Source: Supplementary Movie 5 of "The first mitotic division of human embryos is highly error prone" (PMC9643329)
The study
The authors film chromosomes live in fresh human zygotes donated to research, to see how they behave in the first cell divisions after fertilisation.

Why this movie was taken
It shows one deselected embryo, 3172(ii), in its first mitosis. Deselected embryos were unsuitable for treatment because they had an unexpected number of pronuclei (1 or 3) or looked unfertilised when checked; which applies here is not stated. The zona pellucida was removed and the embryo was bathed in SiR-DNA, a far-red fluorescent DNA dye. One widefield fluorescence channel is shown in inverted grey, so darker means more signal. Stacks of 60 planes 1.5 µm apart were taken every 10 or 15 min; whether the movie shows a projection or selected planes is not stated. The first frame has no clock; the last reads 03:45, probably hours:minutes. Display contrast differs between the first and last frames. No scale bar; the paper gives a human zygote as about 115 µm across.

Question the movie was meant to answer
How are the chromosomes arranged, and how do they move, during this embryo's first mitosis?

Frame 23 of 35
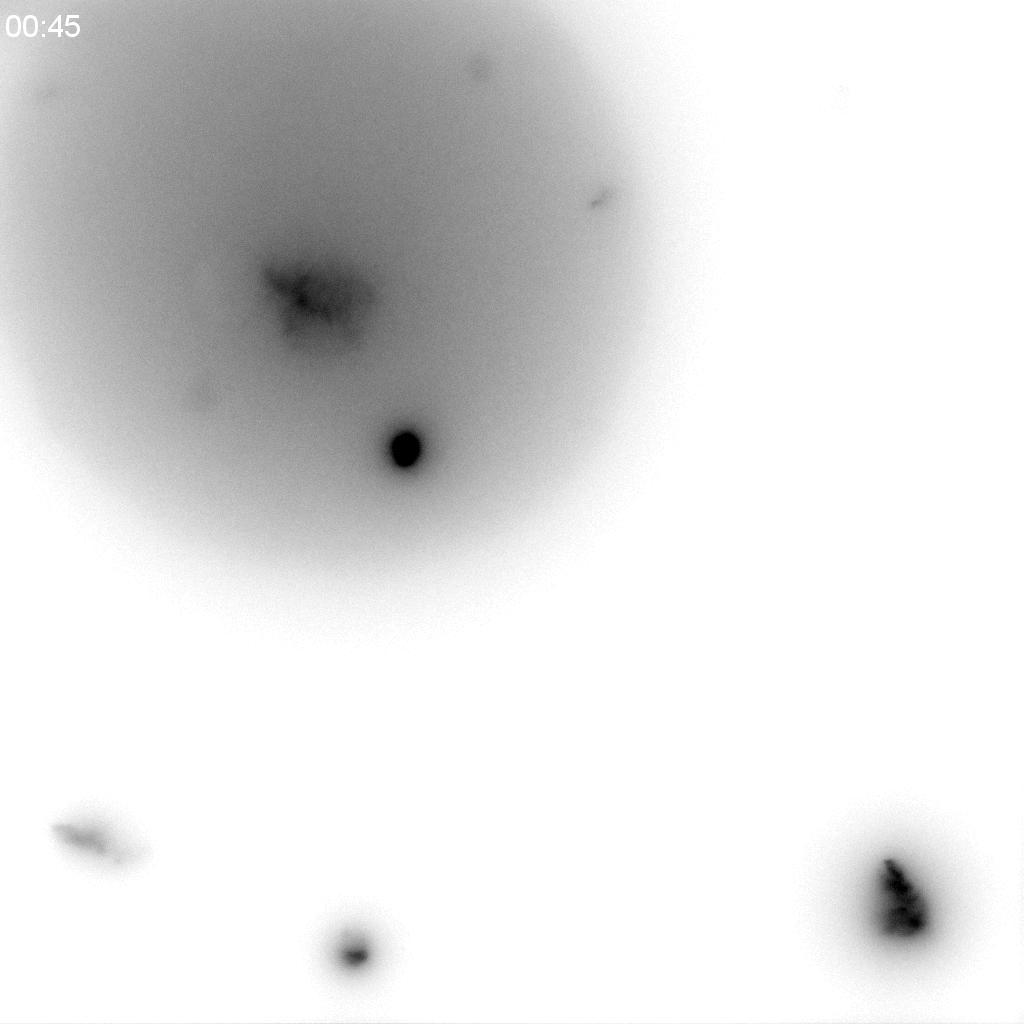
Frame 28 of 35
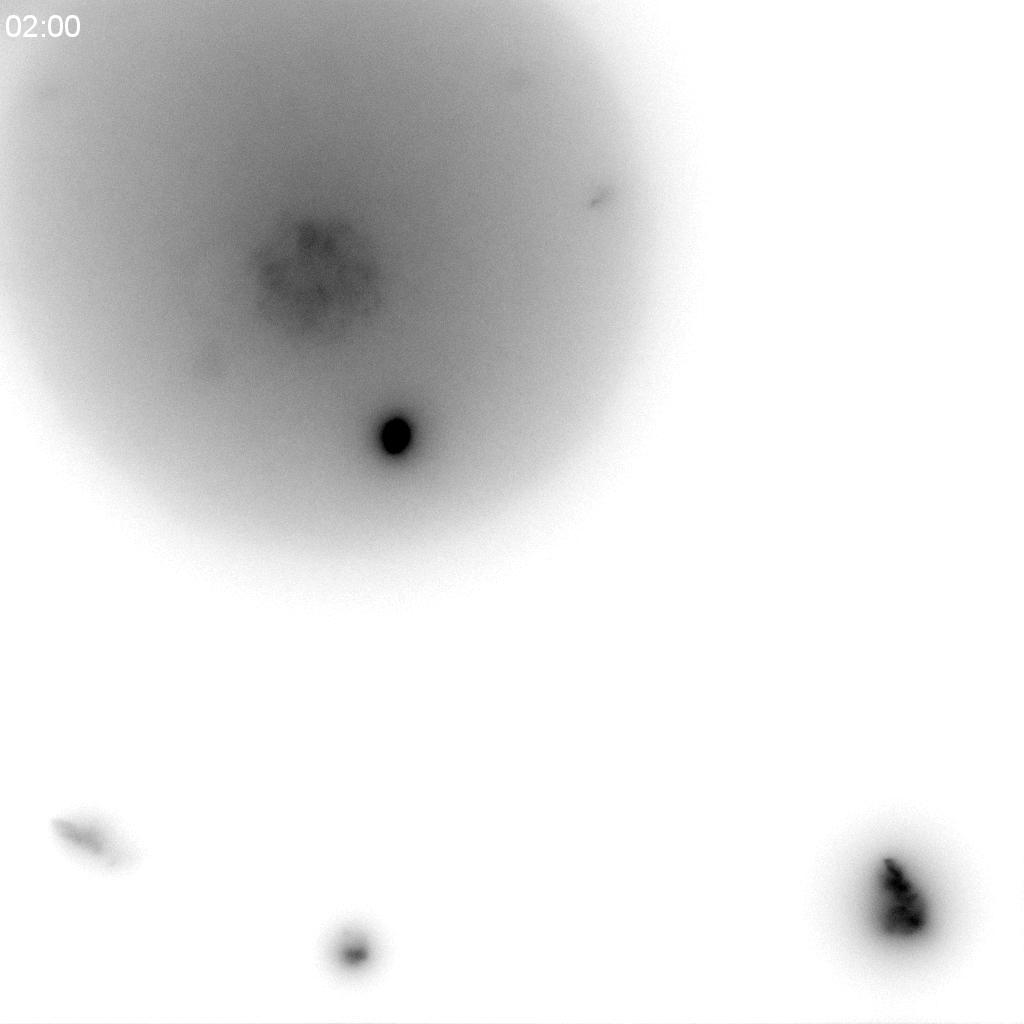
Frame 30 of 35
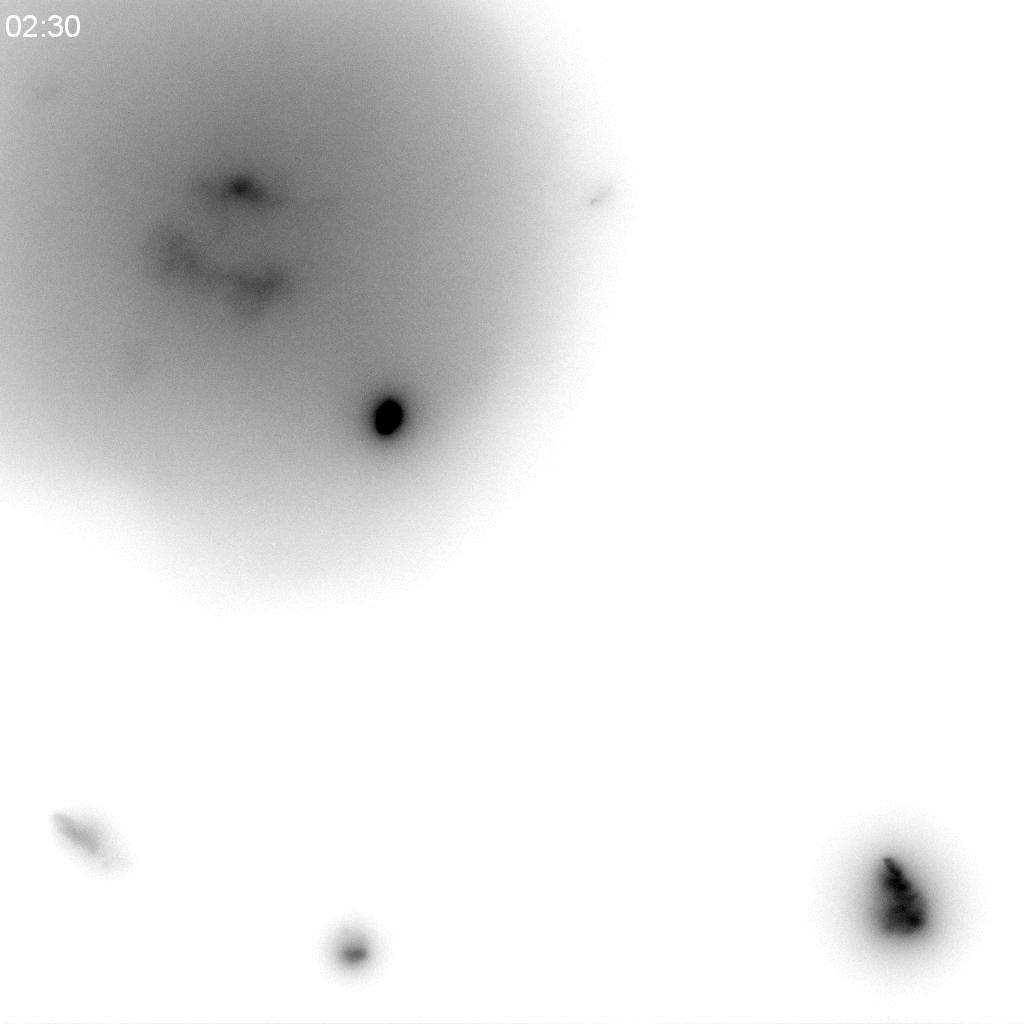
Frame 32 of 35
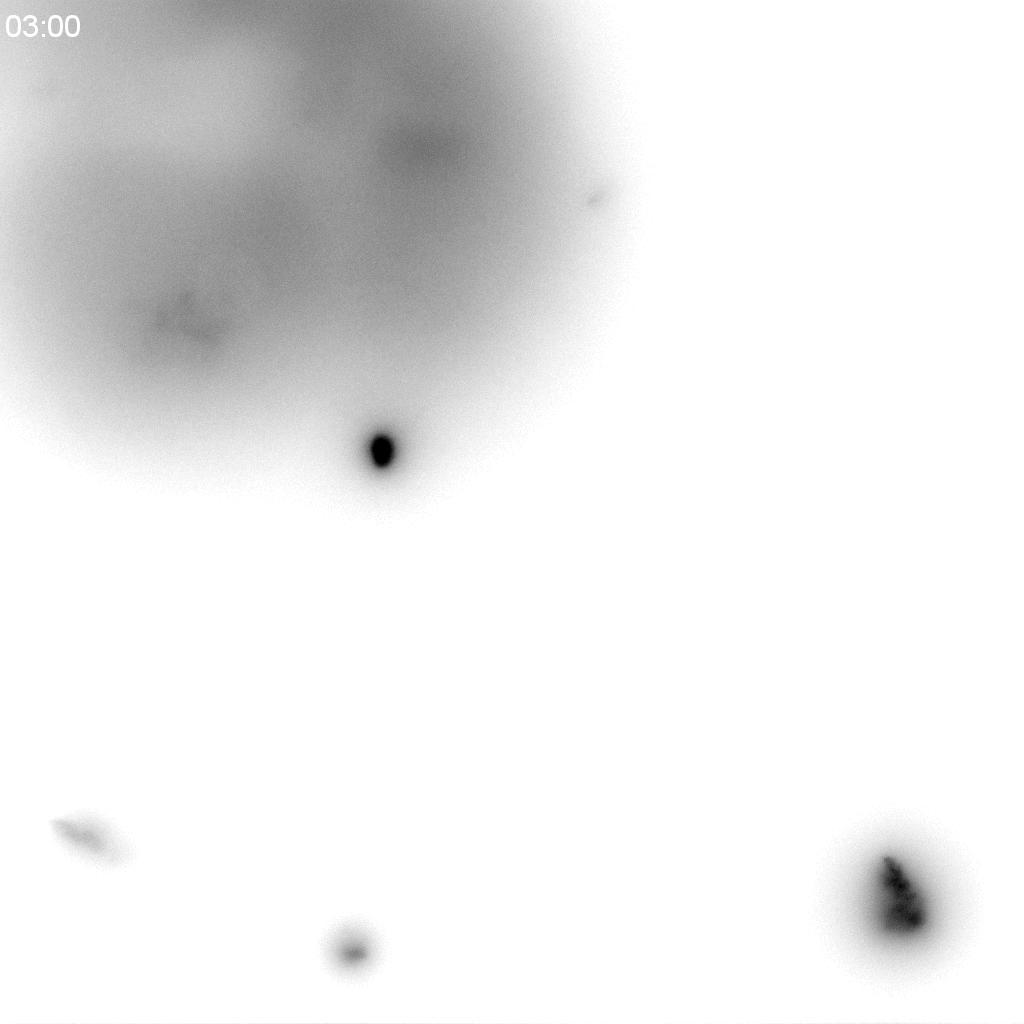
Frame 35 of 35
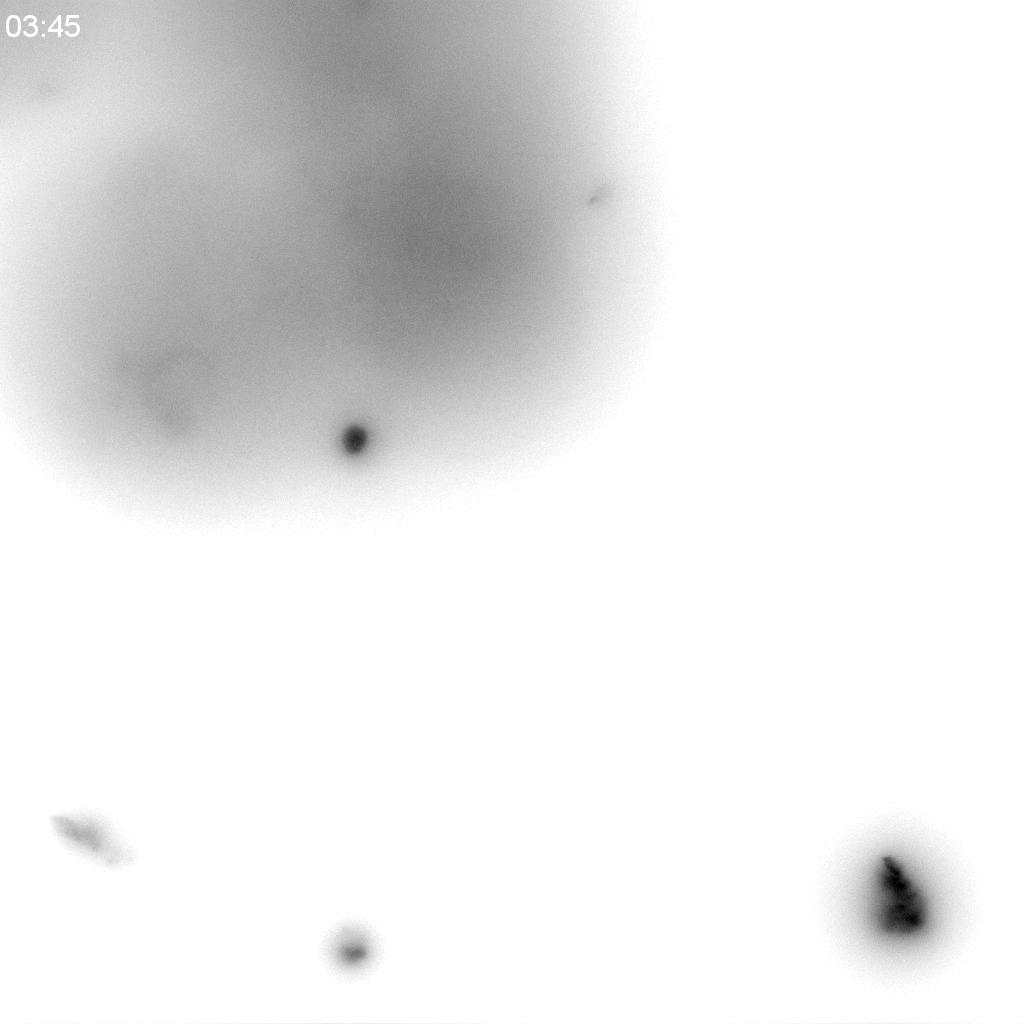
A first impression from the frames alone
Chromosomes segregate in three visible directions: one set leaves as a compact mass, the other two start as a single crescent. Seen: at 02:15 the chromosomes form a compact mass and a crescent with a pale gap between them. At 02:30 the crescent thickens at both ends, which are still linked. At 02:45 three masses are separate. Inference: two overlapping spindles, as the paper's legend says, could share one side and diverge on the other, so one compact set would hold chromatids from both spindles. One tripolar spindle would also give three sets. The two models predict different parental content: two spindles could mix genomes in the compact set and leave the crescent ends mostly of one parent each, while a tripolar spindle would not sort by parent.

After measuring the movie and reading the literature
Three-way chromosome split in a three-pronucleus human zygote
In this one abnormally fertilised human egg with three pronuclei, the chromosomes split into a compact group and a curved group that then broke in two; the authors already show and label the three groups, and DNA staining alone cannot tell whether one three-poled spindle or two crossed spindles caused it.

The test that would settle the mechanism, labelled microtubules or poles in this embryo, was not done, and the original stacks are not available here. What follows is one embryo seen through a DNA dye.

As anaphase began the chromosomes formed one round mass. Fifteen minutes later a compact mass had moved away from a crescent, with a clear gap between them. At 02:30 the crescent was denser at both ends, and by 02:45 there were three masses. Its ends are joined by weaker signal: stricter settings already split it at 02:15 and 02:30. The third mass is weak and out of focus, yet stands above three cytoplasm spots. A fainter patch nearby does not, although the lowest threshold picks it up. Chromosome pixels were not clipped, and total signal was steady until 02:30. The observation is real.

The same measurement gives two chromosome masses in bipolar Movie 1 and four groups in Movie 6, which has two separate spindles. Movies 2 and 9, both labelled multipolar, show a coherent set and an arc that breaks in two.

The mechanism stays open. The first reader set two spindles sharing one side against one tripolar spindle. For chromosomes these are nearly the same geometry: each gives one larger set and two smaller ones. My share for the compact set ranges from 0.38 to 0.73 with settings, so it cannot choose. The proposed parental test is also weaker than stated. There were three pronuclei, hence three genomes, and in cattle a tripolar spindle has been inferred to give biparental, diandric and androgenetic cells. Sorting by parent would not exclude it.

The source paper already reports the finding. Fig. S2a arrows the three masses and marks a lagging chromosome in the gap. Fig. S3a scores the embryo as multipolar, 3PN, while the S2a cartoon draws two crossed spindles. A reviewer doubted that two spindles could be inferred, and the authors toned the wording down. I lean to one functionally tripolar apparatus, at about 60%; the authors' two plate orientations in depth speak against it.

A small residue is the order of events: a coherent set and an arc first, then the arc splits, in 3 of 3 multipolar movies measured. The first split is near equal in only 2 of them, Movie 2's arc splits very unequally (0.43/0.11), and zygote 3034vii in Fig. 2a looks like a counterexample. It also follows from a V-shaped plate. The finding is correct, but it is already in the paper.

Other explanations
1. Two overlapping spindles sharing or fusing one pole region (about 28%). For: the authors' reading and two plate orientations in z. Against: two independent spindles should give four sets, as in Movie 6 (1 of 1). If they share one side they are functionally tripolar, and chromosome images cannot separate the two.
2. Two spindles with a fourth set hidden by overlap, defocus or plane selection (about 8%). For: widefield, movie planes unstated, the faint patch at frame 31. Against: its contrast is that of cytoplasm and the total is steady to frame 30.
3. Bipolar anaphase with one bent set (about 3%). For: weakly continuous crescent at 02:15 and 02:30. Against: it divides by 02:45.
4. Clipping or signal loss: rejected.

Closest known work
Nearest: PMC9643329 (opened; source). Same embryo, same three masses arrowed. Left as new: only rough signal shares and the order of splitting.
- PMC9528162 (opened). Bovine multipolar zygotic divisions, haplotyped. For dispermic embryo E07 it infers a tripolar spindle giving biparental diploid, diandric triploid and androgenetic cells. It cites earlier images of tripolar spindles in human 3PN zygotes. Differs: cattle, genomic endpoint.
- PMC8563290 (opened). Dual spindles in bovine zygotes; states that misalignment can segregate parental genomes in different directions.
- PMC5575028 (opened). Human tripolar mitosis inferred from karyomaps of daughter cells plus time lapse; no chromosome movies.
- PMC11199590 (opened). Live human 2PN zygotes with tubulin; five multipolar segregations, one with direct cleavage.
- PMC6814755, PMC5558346: listing only.

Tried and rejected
- A fourth set at frame 31: contrast no higher than cytoplasm, though detected at the lowest threshold.
- Compact share as a test between models: too dependent on settings (0.38-0.73), and both models predict about half.
- Frame 31 watershed: unreliable, it assigns cytoplasm to the faint patch.
- First Movie 2 run cropped part of the chromosomes; rerun with a larger box.
- 'A tripolar spindle would not sort by parent': contradicted as a rule by the bovine E07 inference.
- Following each mass from frame 31 to 32: ambiguous at 15 min sampling.

